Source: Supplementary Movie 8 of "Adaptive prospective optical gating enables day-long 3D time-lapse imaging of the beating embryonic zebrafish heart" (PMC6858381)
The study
The authors develop a light sheet method in which brightfield images of the heartbeat trigger each fluorescence image at one chosen phase of the cardiac cycle, so the beating heart appears still. They apply it to heart development, cell division and the immune response to injury.

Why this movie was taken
It is one of the injury examples. The apex of the ventricle of a living zebrafish was injured with a laser at 72 hours post-fertilisation, and imaging began two hours later. Green is myl7:GFP, marking cardiomyocytes; cyan is mpx:mCherry, marking neutrophils. Single panel; each frame is a maximum intensity projection of a z-stack (64 planes, 1.5 µm apart, according to the supplementary table), so overlap in the image does not prove contact in depth. One stack every 3 min; printed times are hours post-injury, from 2 h 0 min to 24 h 59 min. Scale bar 30 µm. No structure or wound site is labelled in the frames shown.

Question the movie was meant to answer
Where are neutrophils relative to the injured heart over about a day, and how do they move and look?

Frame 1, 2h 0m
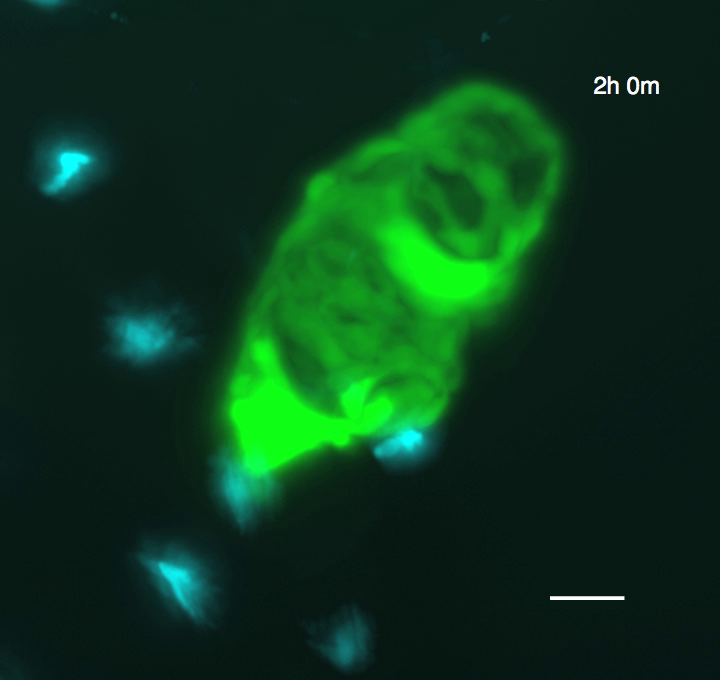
The embryonic zebrafish heart is a muscular tube folded into two chambers, with an atrium that fills a thicker-walled ventricle and the ventricle driving blood out to the body. Its cardiomyocytes express myl7:GFP, so the reporter outlines the muscle wall but leaves endocardium, epicardium and blood unseen. Laser damage at the ventricular apex kills some of this muscle. In other zebrafish wounds, dying cells and their neighbours release ATP, hydrogen peroxide and chemokines that draw in neutrophils, which clear debris but can also harm tissue if they linger. The experiment asks when these cells reach the heart, how long they stay and how they move.

At two hours, neutrophils are already near the muscle: one compact, bright cell lies against the heart margin, and a fainter one overlaps the tip of an intensely GFP-positive wedge at one end. About four more are scattered within tens of micrometres, some elongated or angular as migrating neutrophils often are. The wound is unlabelled. In this injury model it shows as a loss of myl7:GFP (PMC7604347), and in the study's two macrophage movies the macrophages mass around or beside a GFP-poor opening. The similar dim end here, bordered by a bright band and opposite the wedge, is therefore a likelier wound than the wedge itself, but neither is proven. Without a pre-injury frame, recruitment cannot be separated from resident or passing cells, and projection leaves contact unproven.

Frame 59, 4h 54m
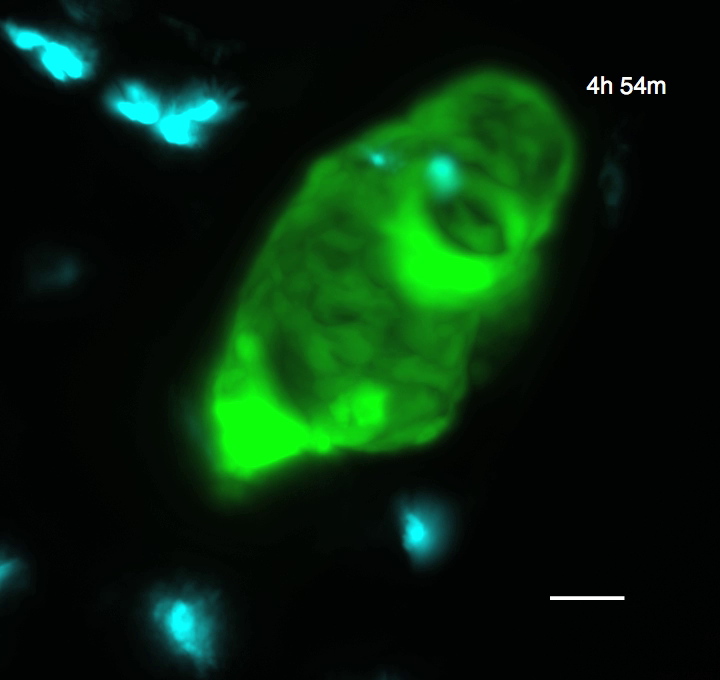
Neutrophils arrive at the bright wedge in bouts separated by empty periods, not in a steady build-up. The two cells first seen there have left by 2 h 30 min, but mpx:mCherry signal then overlaps or touches the wedge in every stack from 2 h 36 min to 3 h 3 min, again from 3 h 12 min to 3 h 27 min, and from 3 h 45 min to 4 h 15 min, when two cells sit at its tip. By 4 h 24 min all are gone, and at 4 h 54 min only a faint glow flanks the wedge while several bright cells cluster tens of micrometres away. Such turnover fits neutrophils moving along the heart and pausing. In other injured larvae they patrol the pericardium and step onto the ventricle from its wall (PMC7604347). Short-lived wound cues could also produce the bouts.

A branched cell appears over the band at 2 h 18 min and over the dim end at 2 h 30 min. From 2 h 54 min a small mCherry spot stays nearly fixed at the edge of that end, so a fragment shed there or taken up by another cell is plausible, while larger compact signals near it change at almost every stack. The muscle keeps its overall form.

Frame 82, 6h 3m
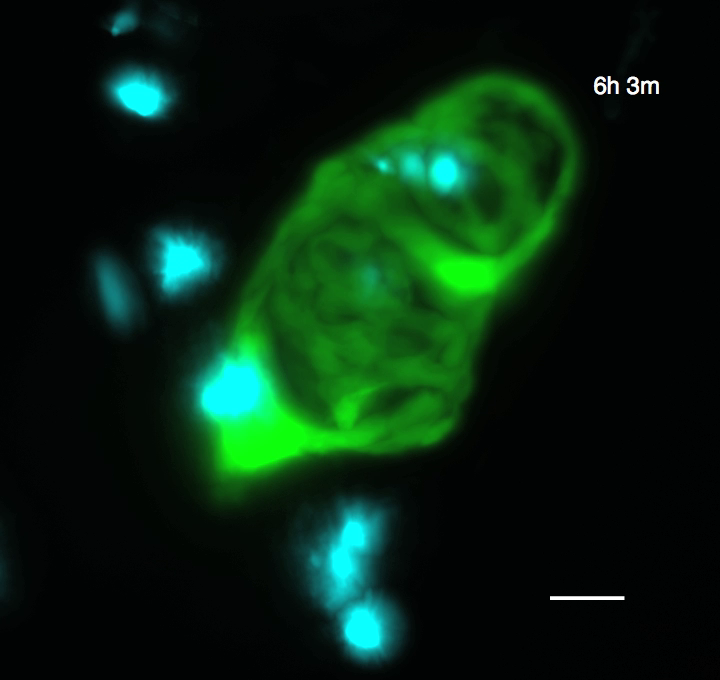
Neutrophils keep returning to the bright wedge, with stays of up to about a quarter of an hour. One touches it at 5 h 12 min and another its tip at 5 h 15 min. Between 5 h 30 min and 5 h 45 min mCherry signal is there in every stack: a cell at the tip, then two along the outer side at 5 h 39 min, then one back at the tip. After a short gap, a compact, bright cell overlaps the side from 5 h 57 min. Cells also move along the adjacent flank towards the wedge between 5 h 24 min and 5 h 36 min, at roughly 5–10 µm/min if they are one cell, plausible for fast crawling. Persisting damage signals could explain these repeated visits, though patrol along the heart surface remains possible.

Near the dim end, the smallest mCherry spot persists while larger, compact signals appear for a single stack, so they are probably separate passing cells. The muscle's folds and the bright band change in one step, through a single odd stack at 5 h 54 min, and the new pattern then holds. A jump this abrupt fits re-locking to a different heartbeat phase, not remodelling.

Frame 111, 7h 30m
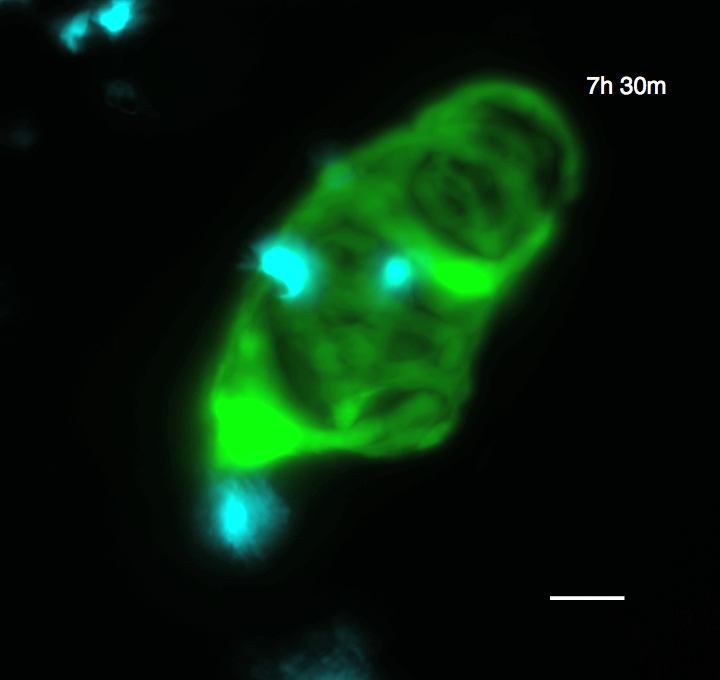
Neutrophils keep exchanging at the bright wedge, and by 7 h 30 min they also overlap the heart well away from it. The cell on the wedge's side at 6 h 3 min is probably the one that steps between flank and wedge until 6 h 18 min, so some cells shuttle at the muscle's edge instead of leaving at once. The wedge is free at 6 h 33 min, is touched again in every stack from 6 h 39 min to 7 h 6 min, and from 7 h 15 min has a cell at its tip or side. On the flank, a pair seen at 6 h 18 min is joined by others, and four bunch there at 6 h 27 min before two lie closer to the wedge at 6 h 33 min. This convergence suggests shared guidance, by a wound cue or a tissue path, although individuals cannot be matched.

At the dim end, one neutrophil meets the outer rim at 7 h 15 min and one overlaps the opening at 7 h 21 min. By 7 h 30 min a bright cell straddles the flank and a smaller signal overlaps the middle of the heart. The long-lasting mCherry spot is still seen at 6 h 30 min and gone by 6 h 42 min, so it was not a permanent deposit. The muscle keeps its overall form.

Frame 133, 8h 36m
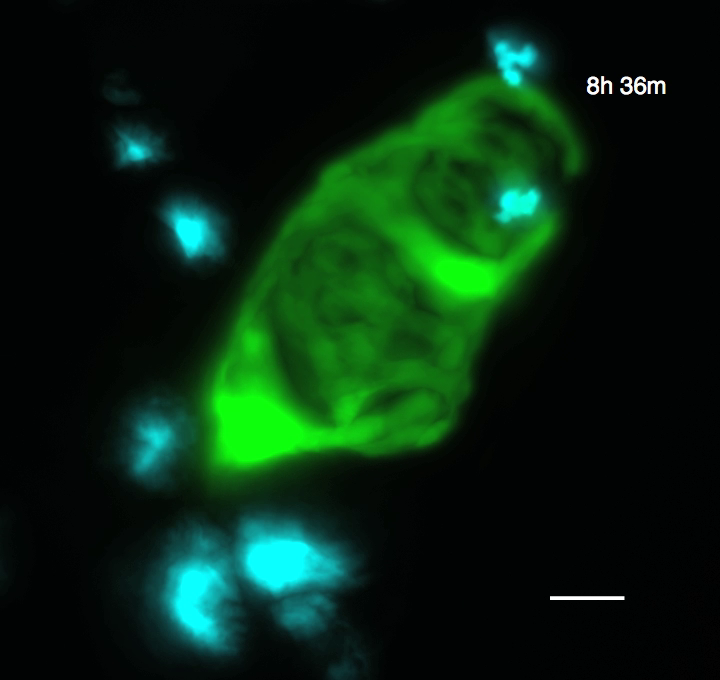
Neutrophils hold the bright wedge for about half an hour, and one then crosses onto the opposite, dim end. The cell on the flank stays near its place until 7 h 42 min and then probably moves onto the wedge by 7 h 51 min, covering about 50 µm at 5–6 µm/min on average. Another takes its place on the flank by 7 h 54 min. mCherry signal touches the wedge in every stack from 7 h 48 min to 8 h 15 min, including two cells in tandem at its tip at 8 h 3 min, and is gone by 8 h 24 min. Two large, bright cells and a fainter one lie beyond the tip at 8 h 36 min. Lingering damage cues or signals between neutrophils, such as the LTB4 relay known from other wounds, could produce this clustering, as could a shared tissue path.

At the dim end, a neutrophil outside the heart at 8 h 21 min crosses the muscle's rim at 8 h 24 min, stretches over it at 8 h 27 min and lies as a lobed cell over the GFP-poor opening by 8 h 36 min. Entry from outside favours crawling over the outer surface. The thin rim of this end now shows a gap that was closed an hour before, while the rest of the muscle is unchanged. Local muscle loss is possible, but a shift in wall position would look similar.

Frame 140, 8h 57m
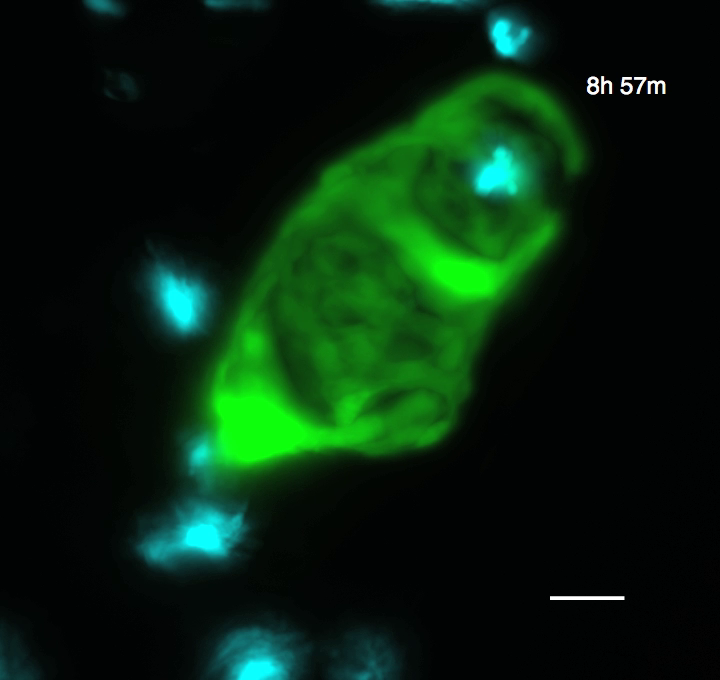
The neutrophil cluster beyond the bright wedge breaks up, while single cells still visit. One neutrophil comes close to the wedge tip at 8 h 42 min, but by 8 h 51 min three lie well beyond it. Meanwhile the cell beside the wedge probably turns in, reaching its edge at 8 h 51 min and its tip at 8 h 54 min. Fading attraction or active reverse migration, known from other zebrafish wounds, could disperse the group, as could random patrol.

Another neutrophil travels down the flank toward the wedge from 8 h 51 min, at roughly 10 µm/min if matched correctly.

The cell over the dim end behaves differently: it is there in every stack, constantly changing its lobes while shifting little overall. This argues against free transport in blood and favours adhesion or crawling. Its arrival over the rim from outside makes the outer surface likelier than the lumen, although projection alone cannot tell. If this end holds the wound, such dwelling is what engagement with damaged tissue would look like, in contrast to the traffic at the wedge. The muscle is unchanged.

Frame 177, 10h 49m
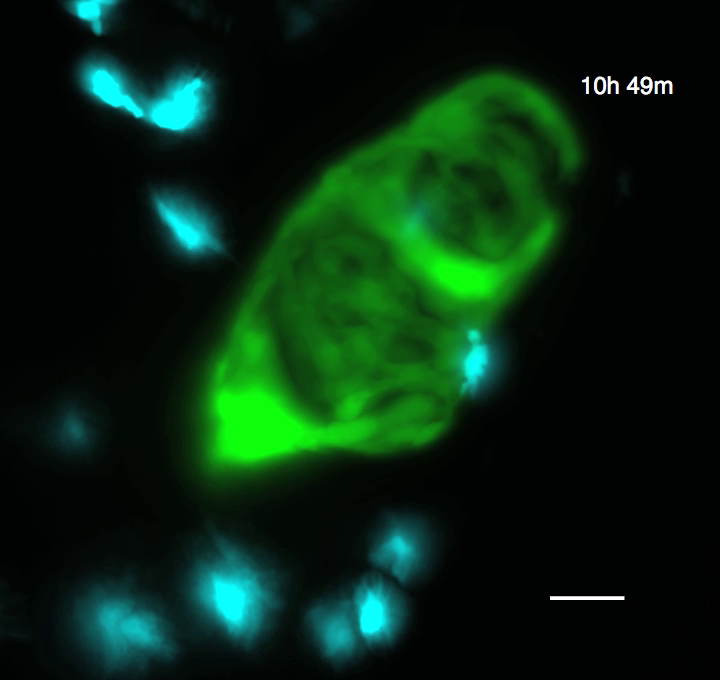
Neutrophils surge back to the bright wedge and hold it for most of an hour. By 9 h 15 min several surround it, and mCherry signal touches it in every stack from 9 h 18 min to 10 h 9 min. At 9 h 33 min a large mass, probably two or more cells, covers much of it in projection, with more queued beyond the tip. One cell is left from 9 h 54 min and slides off the tip by 10 h 12 min. A bright cell visits again from 10 h 22 min to 10 h 28 min, after which the wedge is free. Such a pulse could reflect neutrophil-to-neutrophil signalling that amplifies and then shuts down, or chance convergence of patrolling cells.

On the dim end, one neutrophil can be followed from stack to stack until 10 h 37 min, two hours after it crossed the rim. It sends out and withdraws lobes and wanders at about 3 µm/min, close to the 4.3 µm/min measured on other injured larval ventricles (PMC7604347). A second cell crosses the same rim at 9 h 3 min and passes on over the band by 9 h 24 min. The dweller then leaves, crossing the band at 10 h 40 min and crawling along the heart's edge by 10 h 49 min. Its unbroken path along the edge supports surface crawling. The muscle keeps its form.

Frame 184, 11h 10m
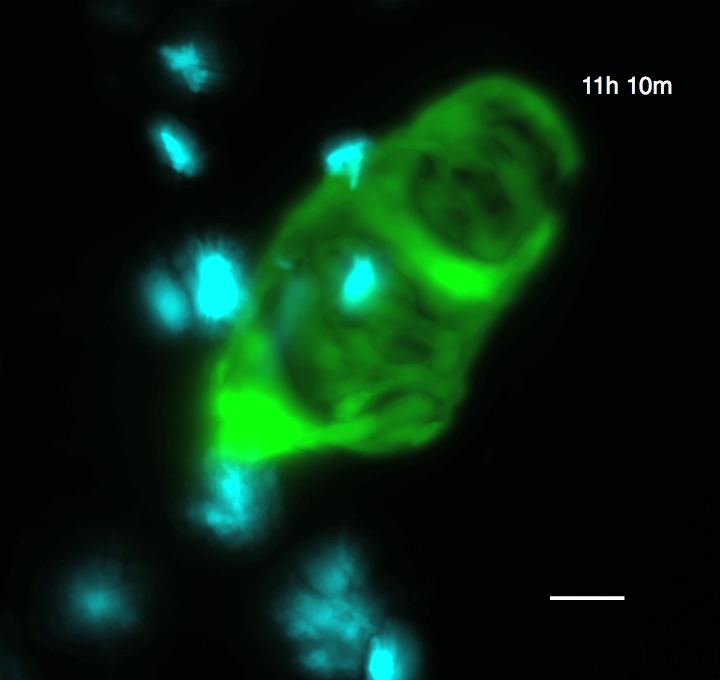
Neutrophils are returning to the heart, but traffic along its flank runs both ways. From 10 h 52 min several approach in a loose file, and at 11 h 1 min one large cell overlaps the flank. If matched correctly, it then travels away from the wedge toward the dim end, while another just outside the wall moves toward the wedge, each at about 6 µm/min. Opposed crawling argues against bulk flow or heart movement carrying them, and suggests local cues or patrol along a shared surface compete with any wound gradient.

The neutrophil that had dwelt on the dim end continues along the heart's edge to the corner across from the wedge, pauses there until 10 h 58 min, then stretches outward and leaves the margin by about 11 h 4 min. It has been on the muscle for about 2 h 40 min, within the range of the mean stay of 178 min reported for neutrophils on injured larval ventricles (PMC7604347). A neutrophil nears the wedge at 11 h 7 min and meets its tip at 11 h 10 min, ending about 40 minutes without visits.

Compact cells appear briefly over the dim end and mid-heart; passage through the lumen is possible, but projection cannot distinguish it from crawling on the wall. The muscle is unchanged.

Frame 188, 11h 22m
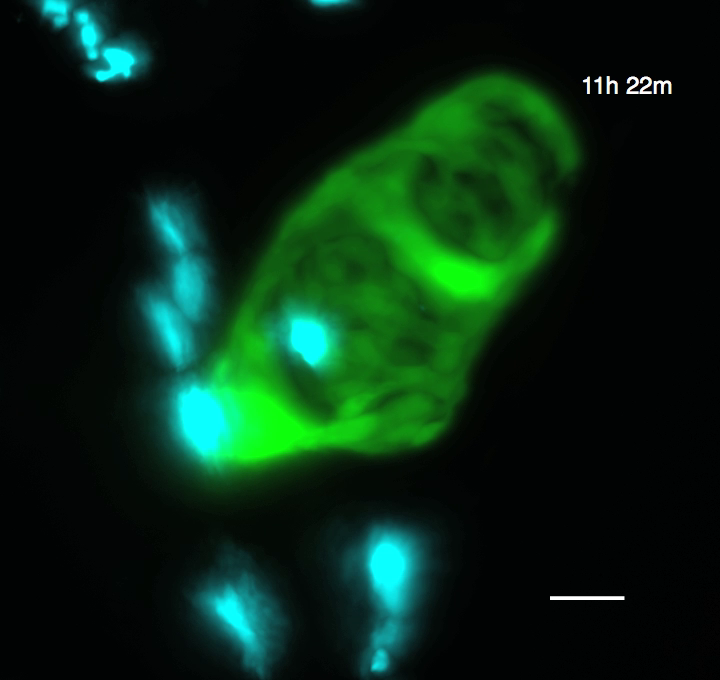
Neutrophils mass again at the bright wedge, with at least one touching or overlapping it in every stack. By 11h 13m two flank the wedge, with a third close behind. By 11h 22m one large cell holds its outer side, while three elongated cells line the flank. If matched correctly, two of these have drawn back 20–25 µm in three minutes as another approached. Arrival and departure therefore overlap, consistent with attraction competing with desensitisation or reverse migration, or with two-way traffic on one path.

The neutrophil on the margin near the bright band waits until 11h 13m, then probably moves along the heart toward the wedge at 8–10 µm/min, like the fast crawler seen earlier. It passes over a small mCherry spot that had stayed nearly fixed, and the spot is gone afterwards. Uptake of a cell fragment is possible, but detachment is too. By contrast, the compact cell over the dim end appears only at 11h 19m, making transit with the blood plausible. The muscle is unchanged.

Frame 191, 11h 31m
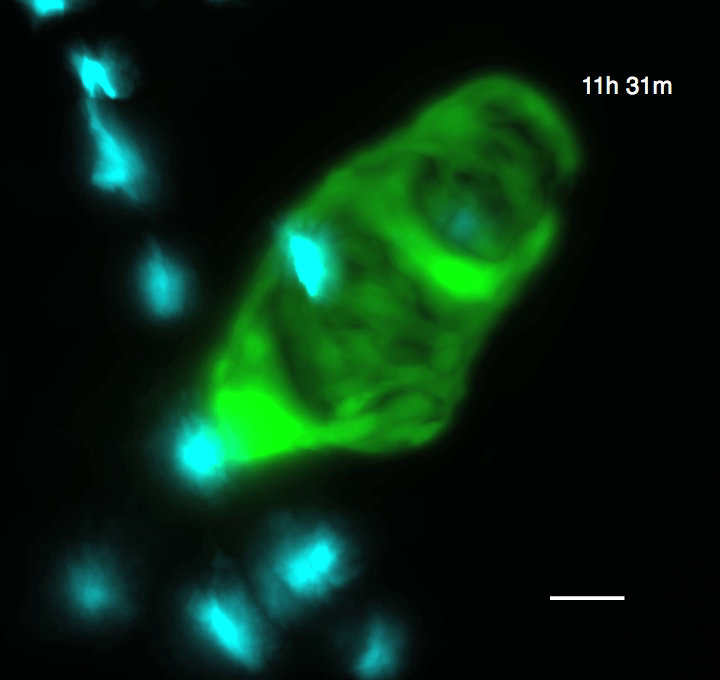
The latest gathering at the bright wedge is loosening, although one cell stays on it throughout. The large cell on the wedge's outer side stays put until 11h 25m, then probably slides about 13 µm to the tip, appearing smaller and rounder by 11h 31m. The neutrophils lining the flank have thinned to one fainter cell, about 30 µm from the muscle. Beyond the heart's wedge-side margin, another probably advances at roughly 9 µm/min to just short of the muscle, then turns away by 11h 28m, so approach need not end in engagement. Weakening cues or desensitisation could explain this.

The mid-heart neutrophil is seen near the flank at 11h 25m, back mid-heart at 11h 28m and near the flank again at 11h 31m. If one cell, it shuttles 30 µm per interval, about 10 µm/min. Two alternating cells, or a tethered cell displaced by flow, remain possible. A faint signal over the dim end appears only at 11h 31m. The muscle is unchanged.

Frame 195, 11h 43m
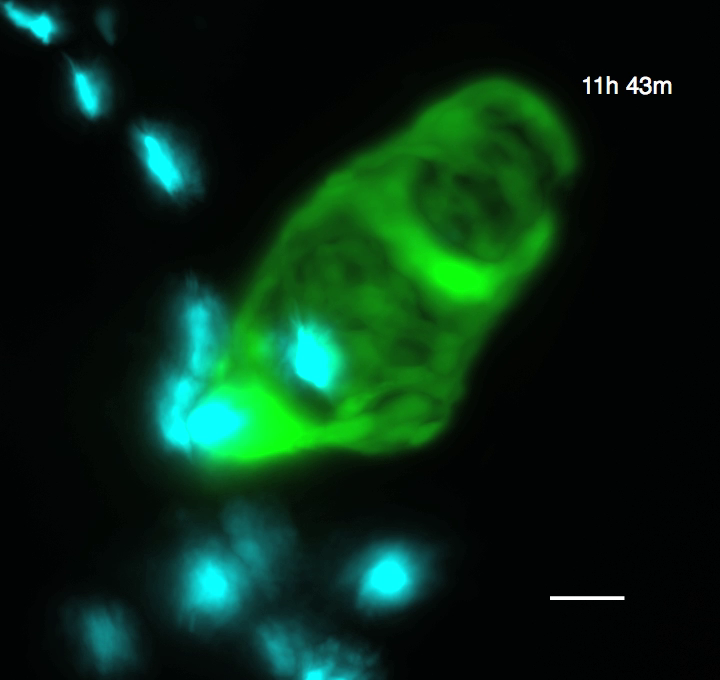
Neutrophils are regathering at the bright wedge, so the loosening at 11h 31m was only a thinning around a cell that stayed. The cell at the wedge tip moves about 10 µm onto the GFP-positive muscle by 11h 37m and is still there at 11h 43m. Two more descend the flank in tandem at roughly 5–6 µm/min. The leader reaches the wedge's side by 11h 43m, while the follower stalls and stretches out behind it. Others are filing in along the same route, which suggests a shared tissue path, perhaps with a wound cue or relay signals from cells already engaged. In other injured larvae neutrophils reach the ventricle from the adjacent pericardial wall (PMC7604347), a candidate for this path. Beyond the heart's wedge-side margin, a neutrophil nears the muscle at 11h 37m but has backed off by 11h 40m, so attraction is not uniform.

The mid-heart cell first shifts to the upper flank, then advances toward the wedge for three intervals at 5–8 µm/min if it is one cell. This steady course favours crawling over tethered displacement, though depth remains unknown. Over the dim end, signals appear only at single times. The muscle is unchanged.

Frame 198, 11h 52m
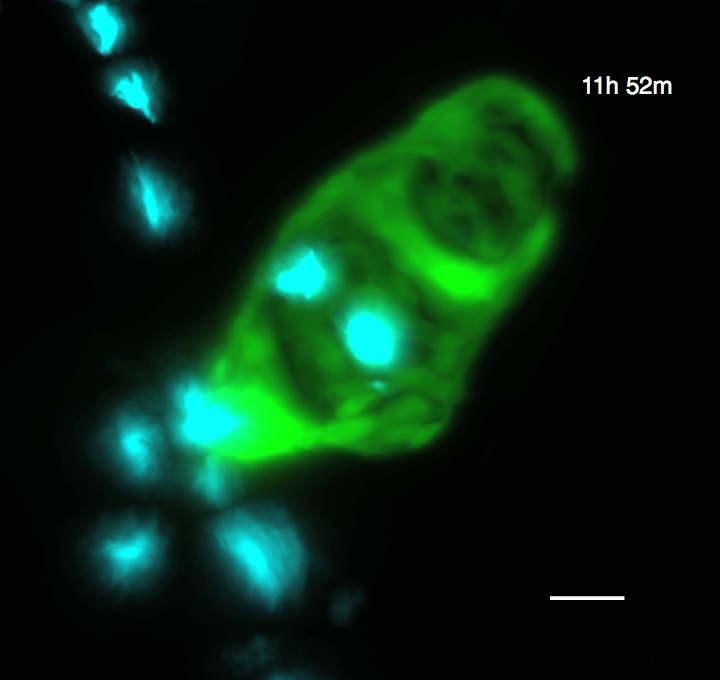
Neutrophils remain engaged at the bright wedge, while another enters the heart region from elsewhere. At least one cell overlaps the wedge in every stack. One lies beyond the tip from 11h 46m and is about 30 µm from the engaged cell by 11h 52m. Some cells therefore hold while others probably withdraw. The file along the flank stalls, bunches and spreads again, so relay attraction, if present, is not pulling it steadily inward.

From beyond the heart's wedge-side margin, a neutrophil stretches toward the muscle by 11h 46m, meets the corner across from the wedge at 11h 49m and probably overlaps mid-heart by 11h 52m. If it is one cell, 11–15 µm/min suggests fast crawling, and bypassing the wedge favours wider surveillance. A tiny mCherry spot behind it could be a shed fragment.

The mid-heart cell reverses, retreating about 33 µm from the wedge, so its earlier steady advance was only one leg of back-and-forth movement. The muscle is unchanged.

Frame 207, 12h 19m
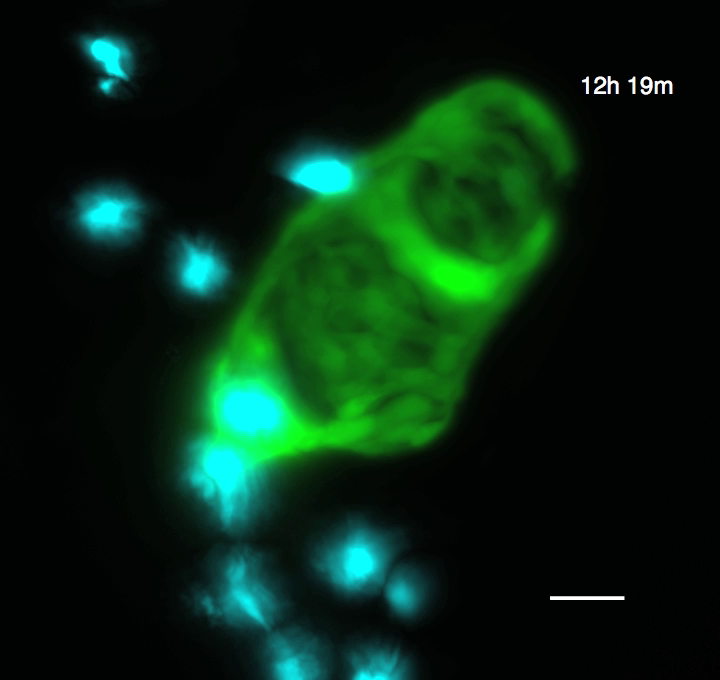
Neutrophil engagement at the bright wedge is the longest so far: mpx:mCherry signal has touched or overlapped it in every stack since about 11h 10m and still does at 12h 19m, while individual cells come and go. For part of this time a cell seems to keep its place on the outer side, so local adhesion or debris handling could hold it, but successive cells could also replace each other.

Several cells crowd the tip at 12h 1m and withdraw by 12h 7m. Two then appear along the wedge's lower margin at 12h 10m, and one has probably started leaving by 12h 13m. By 12h 19m one cell overlaps the wedge and another its tip. Arrest and departure therefore coexist, suggesting neutrophils differ in their response to local cues.

Near the bright band, probably one neutrophil shuttles along the flank at about 4–10 µm/min, consistent with surface patrol. A large, irregular signal over the far rim of the dim end appears only at 11h 55m; fast crawling or passage between stacks could explain it. Compact signals over the middle of the heart last one or two stacks, and both cells seen there earlier are gone by 12h 19m. The muscle is unchanged.

